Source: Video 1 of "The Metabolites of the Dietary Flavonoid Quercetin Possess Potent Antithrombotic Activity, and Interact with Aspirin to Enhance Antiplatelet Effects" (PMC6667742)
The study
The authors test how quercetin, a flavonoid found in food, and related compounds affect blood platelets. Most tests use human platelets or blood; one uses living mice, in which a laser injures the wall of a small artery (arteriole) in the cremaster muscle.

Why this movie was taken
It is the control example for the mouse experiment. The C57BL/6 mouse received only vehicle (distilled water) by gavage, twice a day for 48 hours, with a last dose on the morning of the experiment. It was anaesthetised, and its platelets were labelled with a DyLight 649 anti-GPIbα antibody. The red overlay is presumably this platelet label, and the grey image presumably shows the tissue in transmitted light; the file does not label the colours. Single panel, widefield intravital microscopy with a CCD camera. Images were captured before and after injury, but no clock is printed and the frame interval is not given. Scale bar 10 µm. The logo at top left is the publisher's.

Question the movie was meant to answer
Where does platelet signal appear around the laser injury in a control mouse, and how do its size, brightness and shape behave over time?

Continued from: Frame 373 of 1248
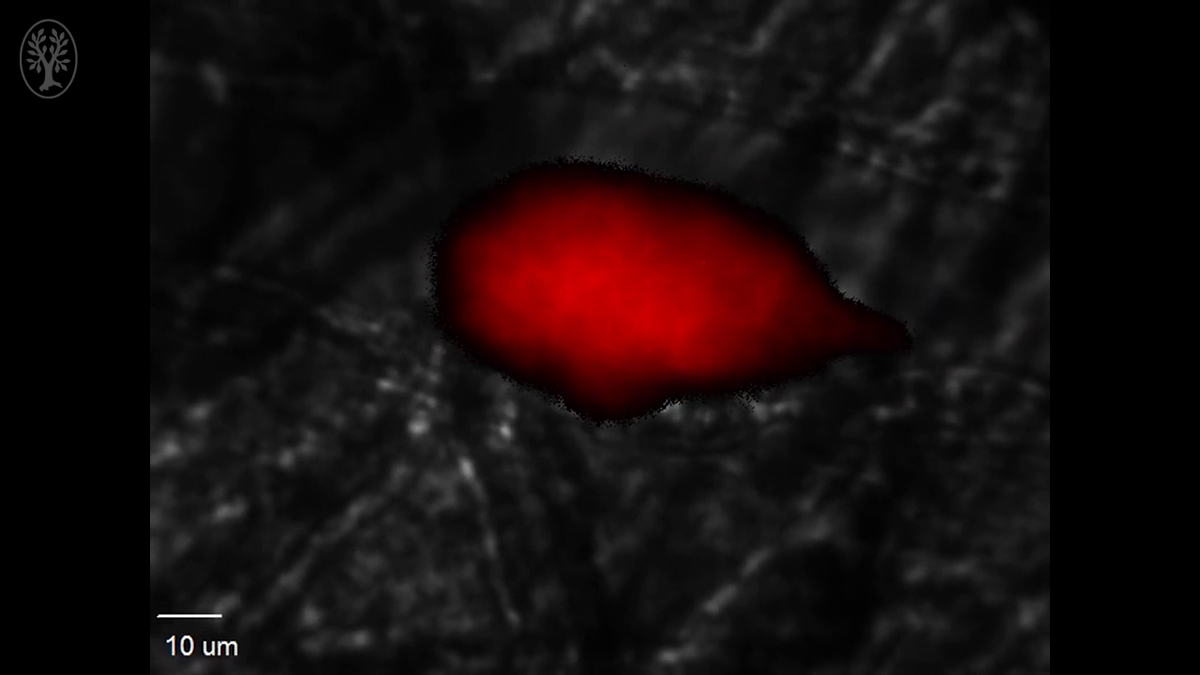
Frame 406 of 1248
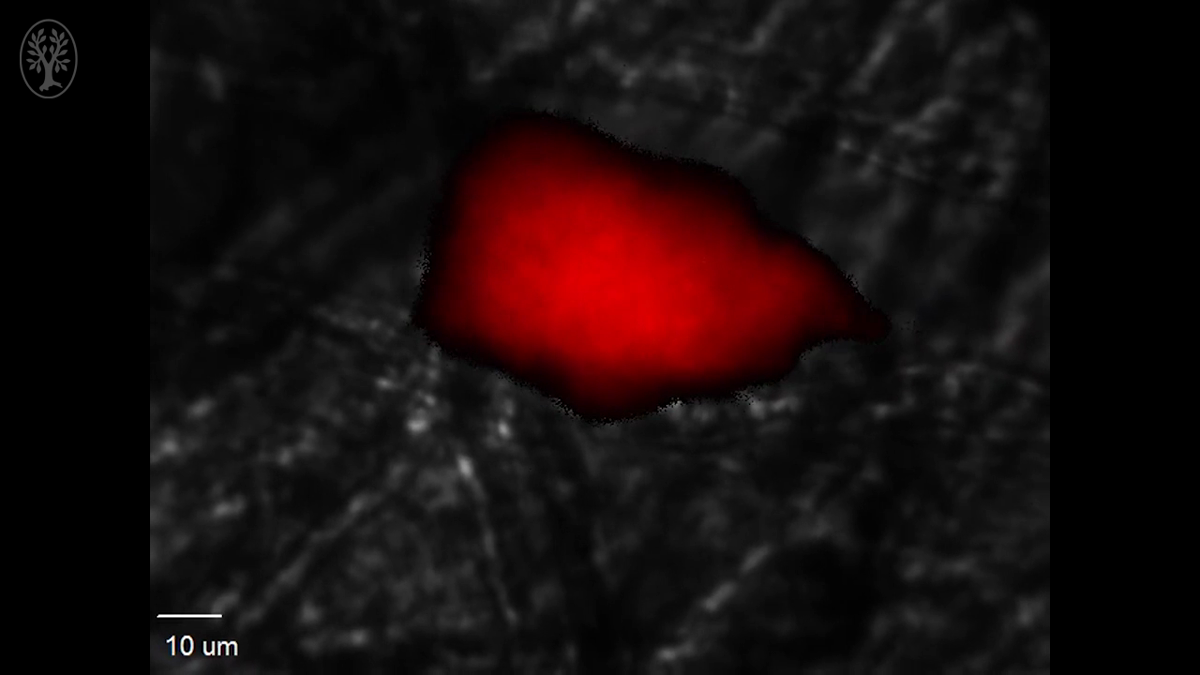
The thrombus swings back to net growth, and its lumen-facing, upstream side gains most. Its crest rises steadily by about 7-8 µm and shifts slightly upstream, leaving only about 3-4 µm of lumen uncovered in this view. Anti-GPIbα signal also brightens through the middle, mainly after frame 395, so platelets are probably being added rather than the mass merely changing shape. The rapid crest growth weakens the idea that fast flow through the gap limits retention there, although flow may have slowed as the channel narrowed.

The upstream edge first draws back 2-3 µm, then from about frame 395 spreads some 5 µm along the wall, so capture now reaches the foot too. Downstream, the old tail shortens by about 7 µm by frame 389, probably by shedding or recoil; no free fragment is seen. A short new tip then emerges by frame 406, so flow still pulls at the outer platelets while the wall-side anchor holds.

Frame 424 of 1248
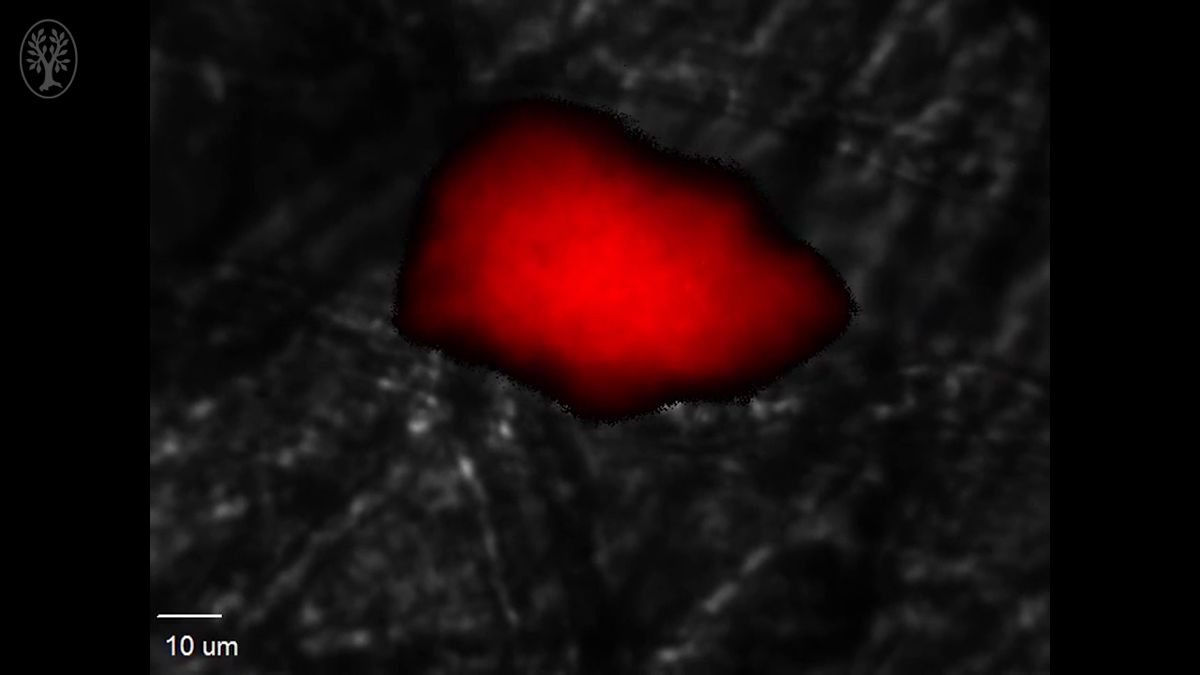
The thrombus keeps gaining platelets while giving up only its flimsiest downstream edge. Flow draws the new tip about 2 µm further into a thread by frame 409. By frame 412 the thread is gone and a blunt end lies about 9 µm further back. The thread probably snapped and washed away, although recoil into the mass is possible and no free fragment is seen. The end then creeps forward only 1-2 µm, so renewed stretching is slow.

The upstream foot spreads about 3 µm along the wall, nearly all by frame 415, and the crest rises about 2 µm, mostly by frame 412. Anti-GPIbα signal keeps brightening through the centre after the outline has almost stopped advancing. Platelets are therefore probably still accumulating in depth or packing closer, as contraction would also produce. Only about 2 µm of lumen stays uncovered in this view, yet the thread's abrupt loss suggests blood still gets past.

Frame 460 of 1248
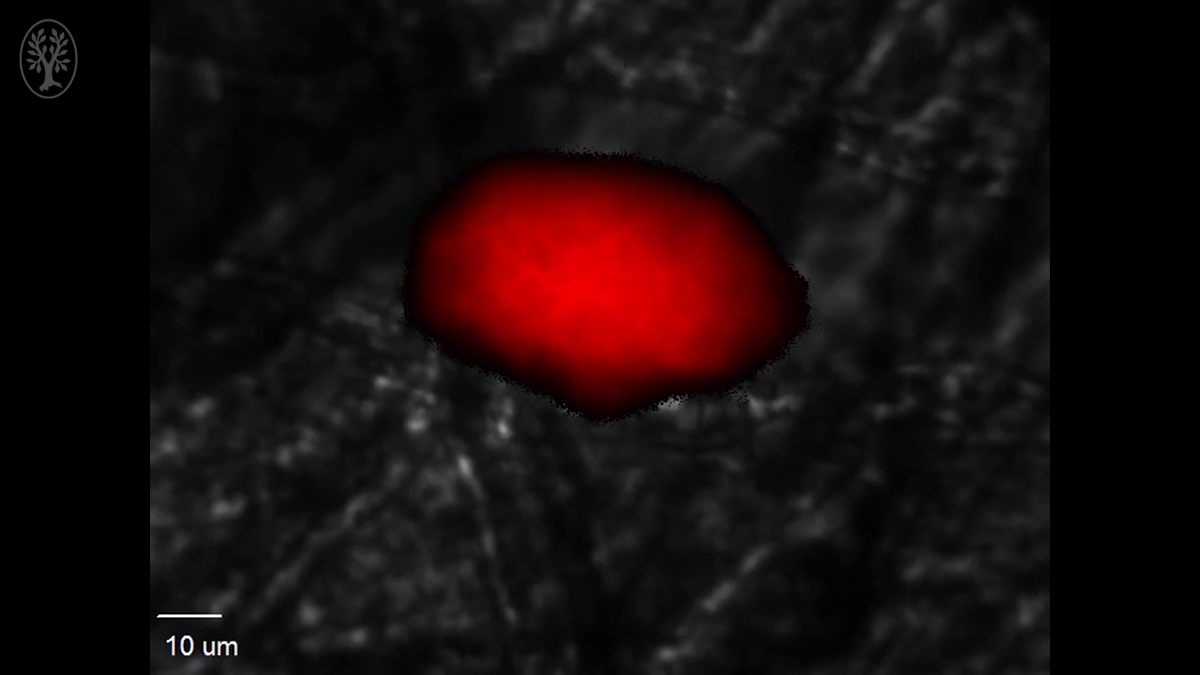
The thrombus swings from growth to loss, and this time flow takes its lumen-facing cap as well as its downstream tip. Up to frame 436 the tip stretches about 3-4 µm and the notch on the downstream flank fills in. The tip then retreats about 7 µm by frame 442, while the crest leans downstream without losing height. Between frames 442 and 448 the crest drops about 6 µm, then sinks about 2 µm more by frame 460, leaving a smooth dome and roughly 10 µm of lumen uncovered.

This order suggests shear first dragged loosely linked outer platelets downstream, then stripped them off, probably helped by the narrow gap. No free fragment is seen. Contraction could also round the mass, but so abrupt a drop, without clear central brightening, favours shedding. The centre's anti-GPIbα signal stays strong, the wall-side anchor holds and the upstream edge recedes only 1-2 µm, so most of the core survives. Recent crest growth was therefore only weakly secured.

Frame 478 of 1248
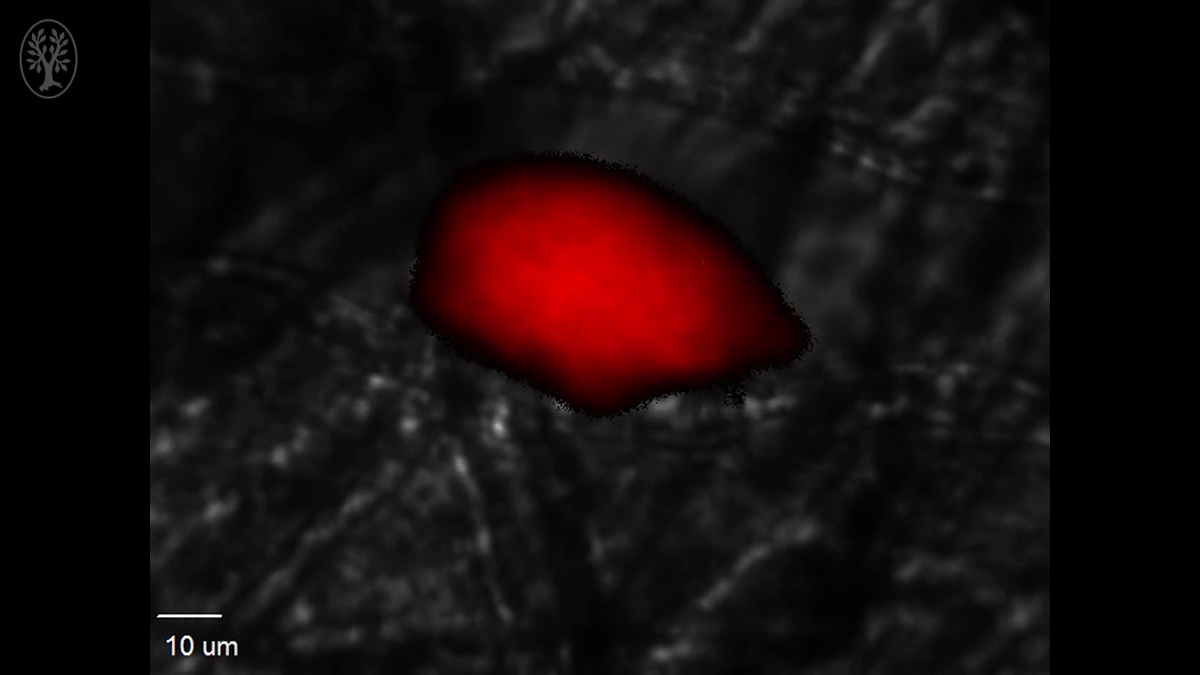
The thrombus keeps losing platelets, but the loss has moved from its crest to its downstream, lumen-facing shoulder. Up to frame 466 this shoulder leans downstream. By frame 469 a shallow dip separates it from the crest and its anti-GPIbα signal is dim, suggesting that platelets there are being drawn out or thinned. By frame 472 the bulge is gone, leaving a steep, nearly straight slope about 6 µm further inside the old outline.

This stepwise loss fits flow pulling weakly linked outer platelets until their bonds fail, although some may have been swept into the tip, and no free fragment is seen. The downstream end then sharpens and settles some 7 µm closer to the wall without reaching much further along the vessel.

The crest height and wall-side anchor barely change, the upstream edge recedes only about 1 µm, and the centre stays bright. The remaining core therefore resists shear, probably through tighter packing or stronger platelet-platelet bonds, which this label cannot distinguish.

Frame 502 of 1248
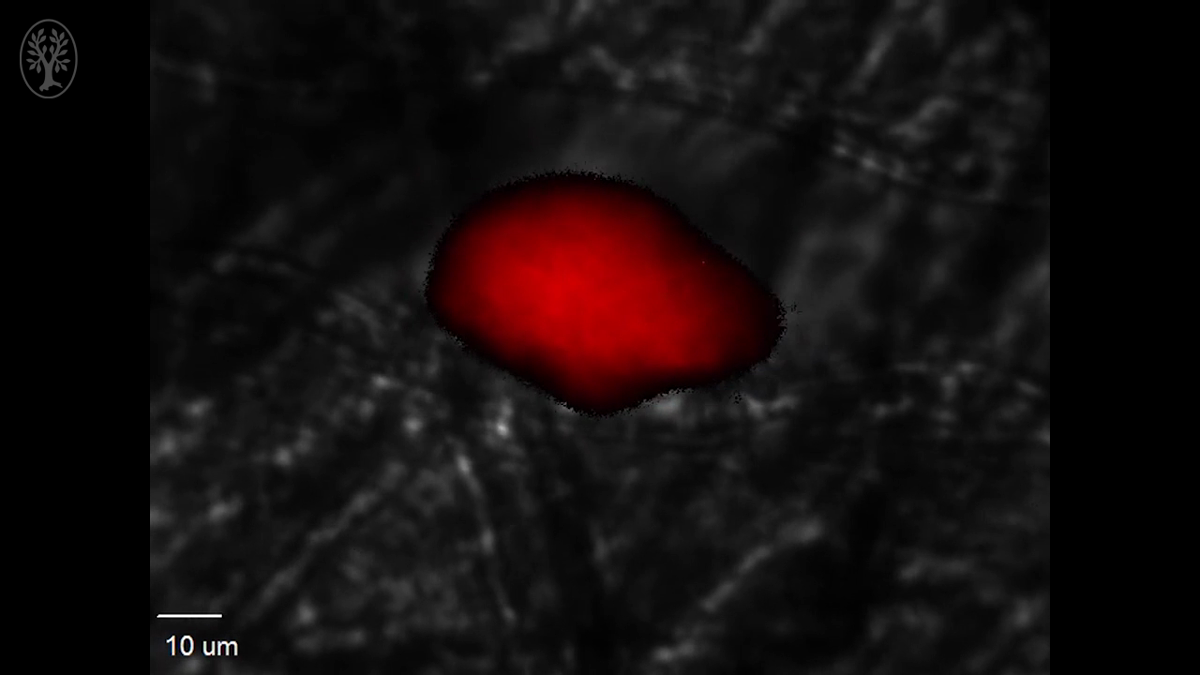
The thrombus continues its net loss, now on its upstream and lumen-facing sides as well as downstream. Its downstream tip repeatedly sharpens and blunts: it is rounded by frame 482, pointed at 486, blunt again by 490-494, pointed at 498 and blunt at 502, ending about 4 µm further back. Flow is probably drawing loosely bound platelets into short points that break off or recoil, although no free fragment is seen.

The crest holds until about frame 490, then sinks some 3 µm, mostly by frame 494, leaving roughly 13 µm of lumen uncovered. The upstream edge creeps back about 2-3 µm, a little of it through tissue shift.

Anti-GPIbα signal fades modestly even in the centre, so the core no longer looks as stable as at frame 478. Platelet loss through the depth fits this better than contraction, which should concentrate the label. Bleaching, focus or GPIbα shedding could also dim the mass and pull its blurred outline inward. The wall-side anchor holds.

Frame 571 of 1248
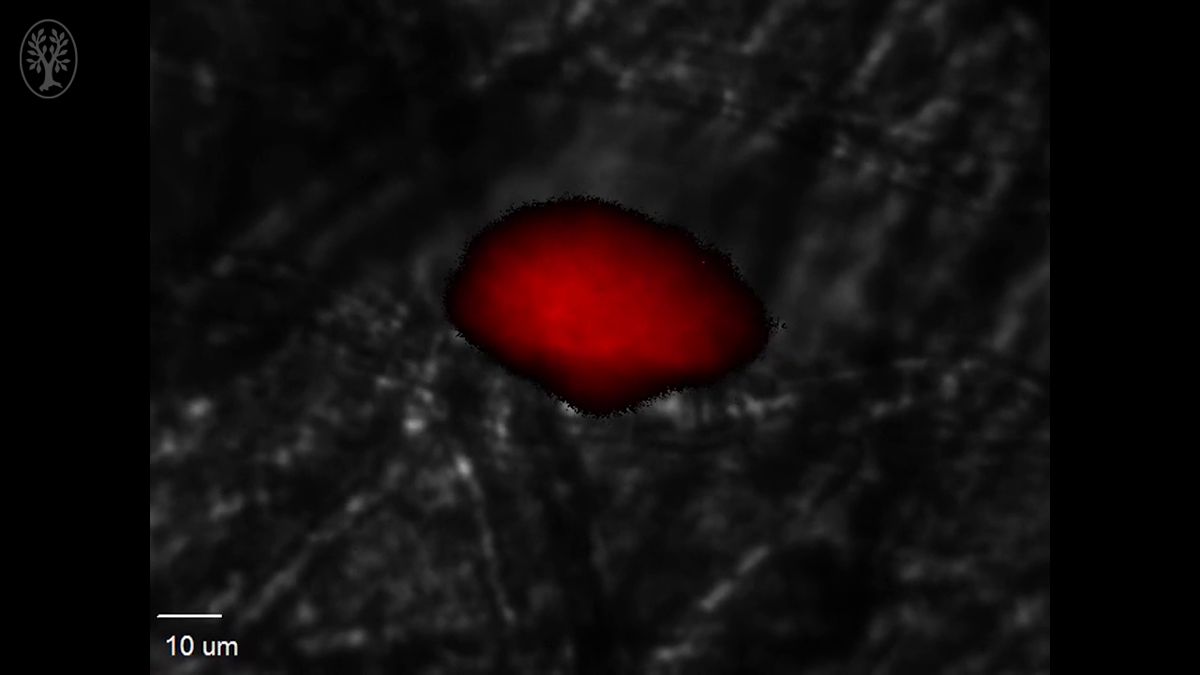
The thrombus keeps shrinking, but more slowly and on all its free sides, while its hold on the wall stays firm. The crest sinks about 3 µm by frame 525, holds until about frame 559, then drops about 1 µm more, leaving roughly 17 µm of lumen uncovered. The upstream edge draws back about 3 µm, so shear on the downstream side alone cannot explain the loss.

Flow still remodels the downstream side: the tip blunts by frame 513, the lumen-facing shoulder rounds out by frame 525, and a short point re-forms by frames 537-548. This suggests outer platelets sliding downstream before leaving in small, unseen amounts, with capture no longer replacing them.

The central anti-GPIbα signal changes little compared with the outline, which fits a persisting core losing its looser outer layer. Contraction driven by platelet myosin could also draw the margins inward, but the centre does not clearly brighten, so contraction remains a guess. A slight focus shift in the tissue may add to the apparent shrinkage.

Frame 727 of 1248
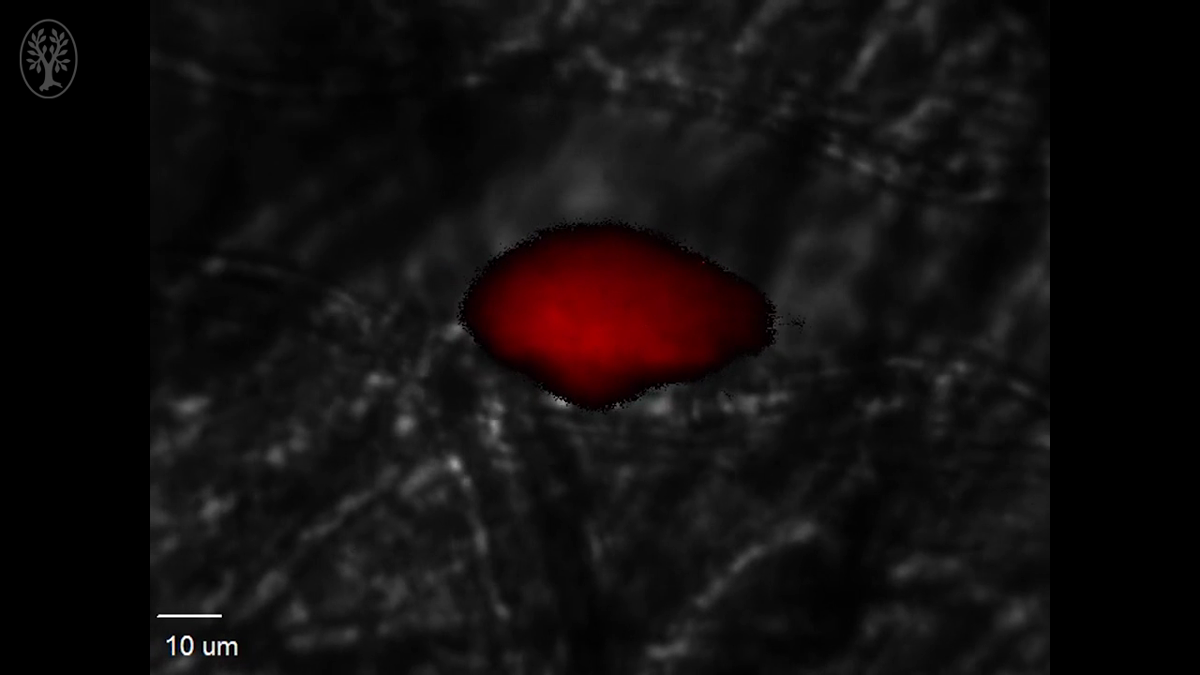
The thrombus keeps regressing, in a slow, nearly steady way rather than through abrupt losses, and flow draws what remains into a low teardrop. Its crest sinks about 2-3 µm by frame 649, pauses until about 675, then drops another 1 µm, leaving roughly 21 µm of lumen uncovered. The upstream edge draws back about 3-4 µm even though the tissue drifts about 1 µm the other way, so this side truly loses ground. The downstream tip blunts by frame 597, lengthens some 3-4 µm by about 709, then recoils or sheds about 1 µm; the few faint specks beyond it are too sparse to call an embolus.

This fits outer platelets creeping downstream and leaving singly or in small groups, with little replacement, perhaps because agonist release at the injury is waning. Anti-GPIbα signal now dims gradually in the centre too, by about a seventh, while total signal falls by nearly a third, so the core no longer looks as constant as at frame 571. Loss through the depth could explain that, but bleaching, GPIbα shedding or changing tissue focus could also dim the mass and shrink its visible outline. The wall-side anchor persists, shifting about 1 µm with the tissue.

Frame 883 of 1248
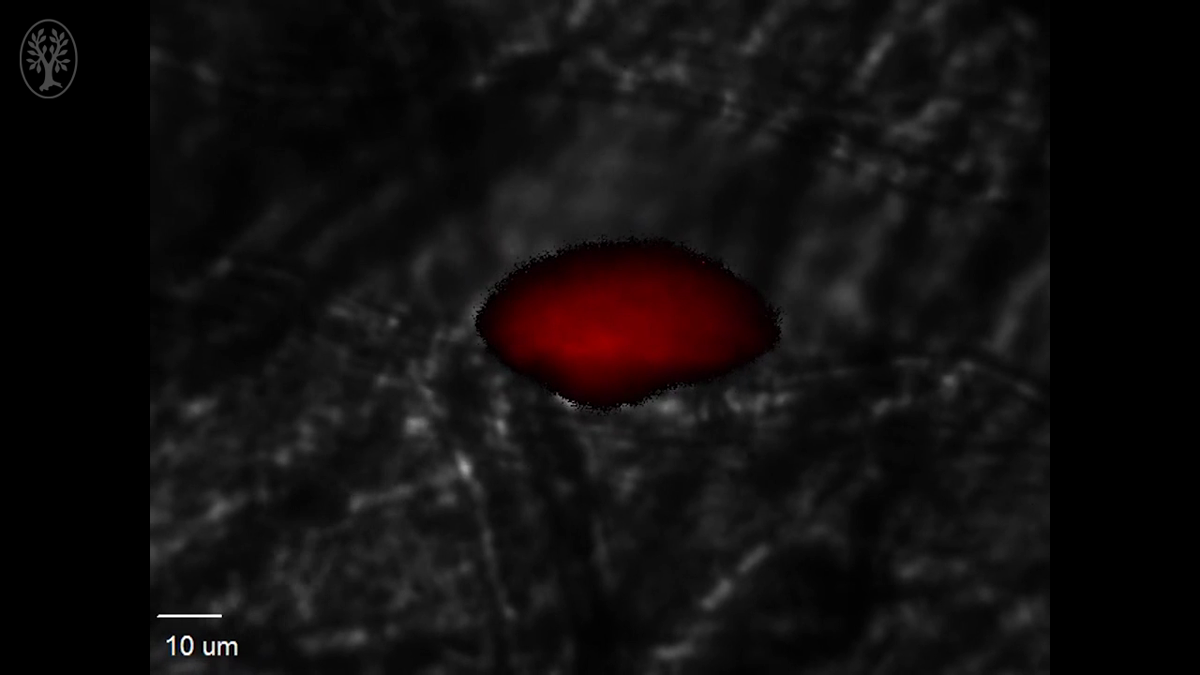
The thrombus is now nearly stable: it still loses a little bulk, but it no longer grows or sheds in visible pieces. Its crest holds until about frame 779, sinks some 1.5-2 µm by frame 805, then stays level, leaving roughly 22-23 µm of lumen uncovered. Flow draws the downstream end into a short point by about frame 793-805, which is blunt by frame 831. Outer platelets may have slid downstream and then detached or recoiled; no fragment is seen.

The tissue itself shifts about 2 µm downstream and partly returns, so the upstream edge truly recedes only about 1 µm, much more slowly than before.

Anti-GPIbα signal fades across the mass, yet the brightest zone stays near the injured wall. Fading with so little change in outline could reflect bleaching, focus drift or GPIbα shedding as much as platelet loss. The remaining platelets are probably a well-bonded core, perhaps strengthened by fibrin, which is not labelled here.

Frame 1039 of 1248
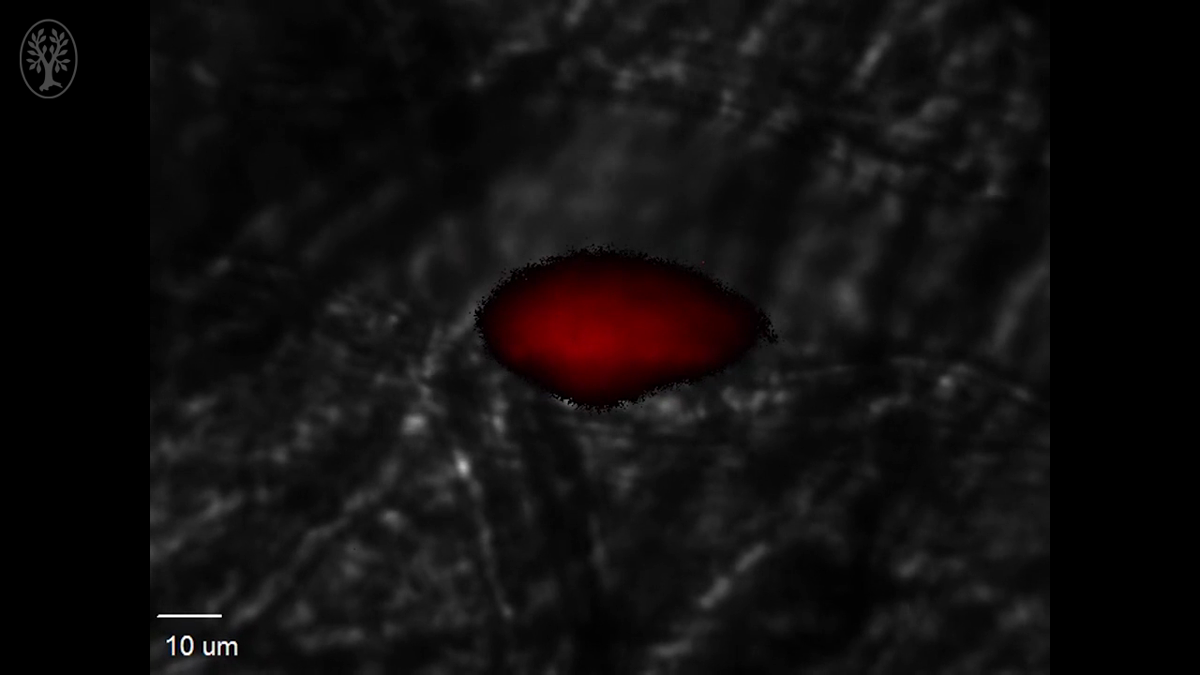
The thrombus still yields slowly to flow, which now trims mainly its downstream, lumen-facing side while the base over the injury holds. The crest sinks about 1.5 µm by frame 961, partly masked at first by a small tissue shift toward the lumen, then about 1 µm more by frame 1009, after which it is nearly level. Roughly 25 µm of lumen is left uncovered.

As the crest settles, the downstream end extends about 2 µm by frame 961, then narrows and by frame 1039 has drawn back about 4 µm, most of it after frame 1009. The shoulder ends about 3 µm lower and the outline peaks farther upstream. This order suggests that loose outer platelets slide into the tip before detaching or recoiling, although no fragment is seen.

The upstream edge barely moves, and the anti-GPIbα signal near the injured wall changes by only a few percent while the downstream part dims by about a quarter. Bleaching alone should not be so local, so platelet loss or thinning there is more likely. A firmly bonded core probably persists, with little new recruitment.

